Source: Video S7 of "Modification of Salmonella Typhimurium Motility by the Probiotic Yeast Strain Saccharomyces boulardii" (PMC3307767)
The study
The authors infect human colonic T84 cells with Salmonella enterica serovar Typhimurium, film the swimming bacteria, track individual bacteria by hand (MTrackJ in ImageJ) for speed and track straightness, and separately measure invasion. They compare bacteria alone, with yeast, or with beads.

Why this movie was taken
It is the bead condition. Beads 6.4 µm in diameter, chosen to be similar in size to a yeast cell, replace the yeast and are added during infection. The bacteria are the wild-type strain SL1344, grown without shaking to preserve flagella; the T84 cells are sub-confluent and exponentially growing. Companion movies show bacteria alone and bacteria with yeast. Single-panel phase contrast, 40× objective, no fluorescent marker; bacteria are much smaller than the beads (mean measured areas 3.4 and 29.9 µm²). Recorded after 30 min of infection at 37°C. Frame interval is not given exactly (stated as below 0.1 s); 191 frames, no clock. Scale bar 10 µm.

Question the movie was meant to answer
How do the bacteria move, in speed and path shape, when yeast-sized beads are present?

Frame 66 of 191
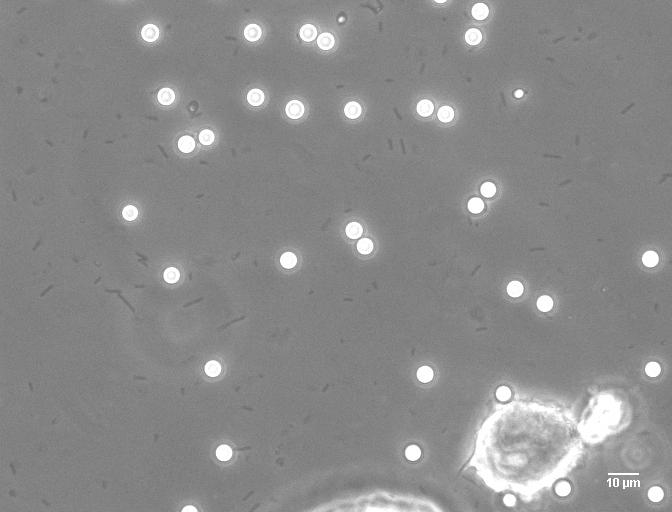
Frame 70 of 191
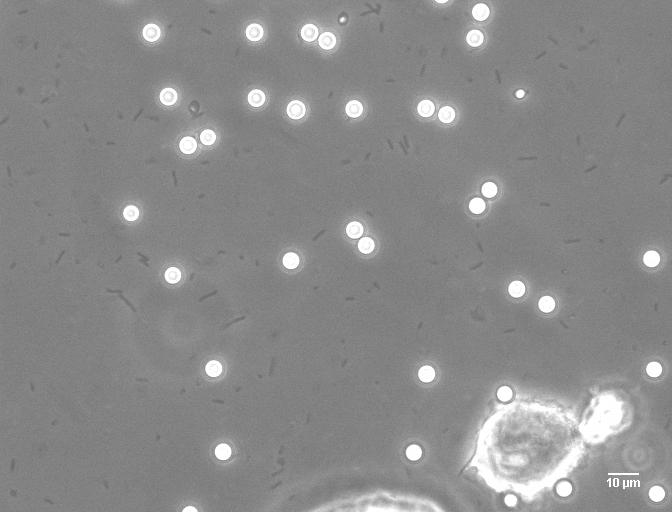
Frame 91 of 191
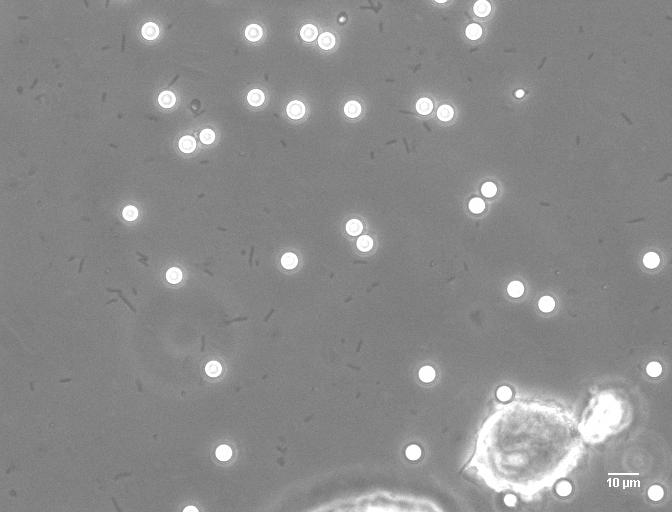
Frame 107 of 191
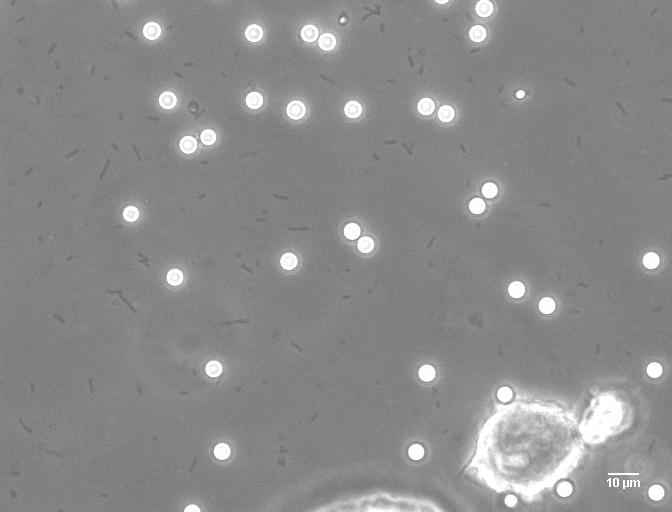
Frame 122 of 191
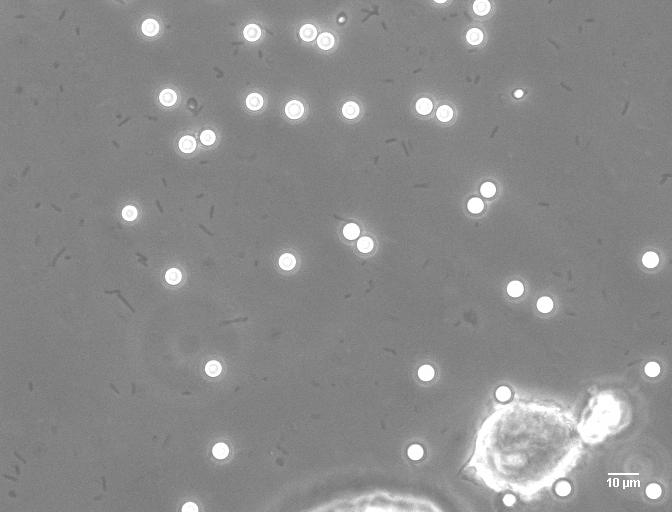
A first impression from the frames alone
Single swimming Salmonella push yeast-sized beads by 1-2 µm at contact. In three encounters (about frames 63-66, 130-134 and 148-151) a rod reaches a bead rim. The bead then starts to move away, roughly along the rod's heading in the last two, by about 1-2 µm within a few intervals. That exceeds the 0.3-0.4 µm estimated for thermal motion over the same time, and nearby beads do not share the move. The implied drag is within the thrust of one bacterium. The study treats beads as passive obstacles, but here they exchange momentum with the bacteria. A freely moving obstacle may alter swimming less than a fixed one. Collisions of this kind are known for other swimmers, so the new part is mainly this infection setting.

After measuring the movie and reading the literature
Swimming Salmonella shove loose yeast-sized beads when they collide
In this one movie, seven loose beads each jumped 1.1 to 1.7 micrometres, and in five of the seven a swimming Salmonella could be seen at the side the bead moved away from; such pushing is already known for other swimming bacteria.

The ideal control, beads with non-motile bacteria, is not among the paper's movies, and one of the reader's three events is not where it was placed. With those limits stated, the core observation holds.

Salmonella swimming over sparse T84 cells meet 6.4 µm beads used as stand-ins for yeast. After tracking 32 beads and removing field jitter, most only jiggle, but seven ordinary beads each jump 1.1-1.7 µm within four frames. In five of the seven a rod is visible at the trailing rim; in two touching pairs it is hidden at onset and emerges later. The bead left of the T84 cell moves 1.67 µm, and an upper-row bead 1.45 µm while a rod stays lodged against it, then slides off. The frame 63-66 event is real but belongs to an upper-left bead (1.09 µm). All seven stay displaced ten frames later.

Chance does not explain this. Mean motion points away from detected rods, beyond all 168 time shifts at each of three settings, and is zero for anchored beads; rods are near in 70-90% of large-move windows and 11-17% of quiet ones. Two earlier detectors failed to show this because the bead halo defeated them, and mean motion begins slightly before rod detection. Outliers number nine in eight of 19 mobile beads, against none in 17 yeast objects with flagella-less bacteria. One yeast doublet in a motile movie is shoved similarly. The control differs in cargo and time.

The cause is inferred. Using each bead's own jiggling as a drag gauge gives 0.25-0.52 pN mean and up to 0.95 pN peak, about what one swimmer is expected to deliver, with the top value above it. Contact and short-range flow cannot be told apart.

The source paper's text, Fig 5, Fig 7 and Table 2 treat collisions only as altering the bacterium. The physics is known: dilute Serratia push beads in the same collision jumps, and algae entrain beads in jumps. What is left as new is the setting: Salmonella, a bigger bead, and an infection dish.

Eight of 19 mobile beads yielded visibly and others are fixed, so 'steric hindrance' here mixes two obstacle types. Whether that matters for swimming or invasion is untested. One further bead that keeps oscillating beside lodged rods may be driven by attached cells; unresolved.

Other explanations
1. Thermal motion (<1%): predicts Gaussian steps with no link to rods. Against: 9 events over 5 robust sd in 19 beads, 70-90% versus 11-17% rod presence, 0 events in 17 control objects.
2. Stage jitter or bulk flow (<1%): jitter is real but shared and removed; anchored and non-touching beads do not share the jumps.
3. Tracking artefact from a dark rod cutting the bead edge (about 1%): 7 of 7 displacements outlast the visit and are visible against a fixed circle; anchored beads visited by rods show 0.000-0.001 µm.
4. Flow from a nearby swimmer without contact (about 7% as the main cause): not excluded. Against it, 5 of 7 show a rod at the rim, and in the frame 148-152 event the rod stays lodged while the bead moves. For it, the rod is hidden in 2 of 7 and mean motion begins before rod detection.
5. Carriage by an attached bacterium: not the three named events, where rods arrive and leave. Plausible for bead 471,38; not resolved.

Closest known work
NEAREST, PMC11509676 (opened, passages read): Serratia at an air-water interface pushing 2.8 µm beads; in dilute suspension, jump-like displacements from near-field collisions, bacteria found opposite the bead's velocity, non-Gaussian tails that become Gaussian once jumps are removed. Same mechanism and signature. Left as new here: only the species, the larger 6.4 µm bead, the dish floor and the presence of host cells. It cites Wu & Libchaber 2000 and Lagarde 2020 (title: from bacteria collision to enhanced diffusion), not opened.
PMC4992151 (opened, passages read): Chlamydomonas entrains 1 µm beads in rare jumps after nearly head-on encounters; swimmer larger than the particle.
PMC6739365 (opened, passages read): E. coli scattering from 3 µm obstacles deliberately fixed to glass; no free beads.
PMC3406100 (not opened; search opening): near-surface swimming and target choice of S. Typhimurium in tissue culture.
PMC11116446 (not opened; search opening): theory of a colloid moved by steric collisions with run-and-tumble particles.

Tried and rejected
- First rim detector: strong effect, but missed two named events fully and can fake 'away' motion when a bead moves past fixed dark objects; not used.
- Absolute-darkness detector: found no contacts, because the halo brightens rods; failed method, not a negative.
- Ring-residual detector: fired in 32-72% of bead-frames from halo asymmetry and showed almost no away-motion (0.002-0.004 µm, within the null range); it cannot test the claim.
- Final detector: chosen after those, so its settings are post hoc; three settings agree. It flags rods near all three named events but misses some frames where the rod is visible (for the T84-side bead it flags 127, 128 and 132, not 130-131, at the main setting).
- Excluded tracks with jumps or swaps: S9 objects 365,240; 536,279; 567,290; 572,328, and four S6 objects.
- Not measured: fraction of contacts that push, bacterial slowing at free versus fixed beads, S3.

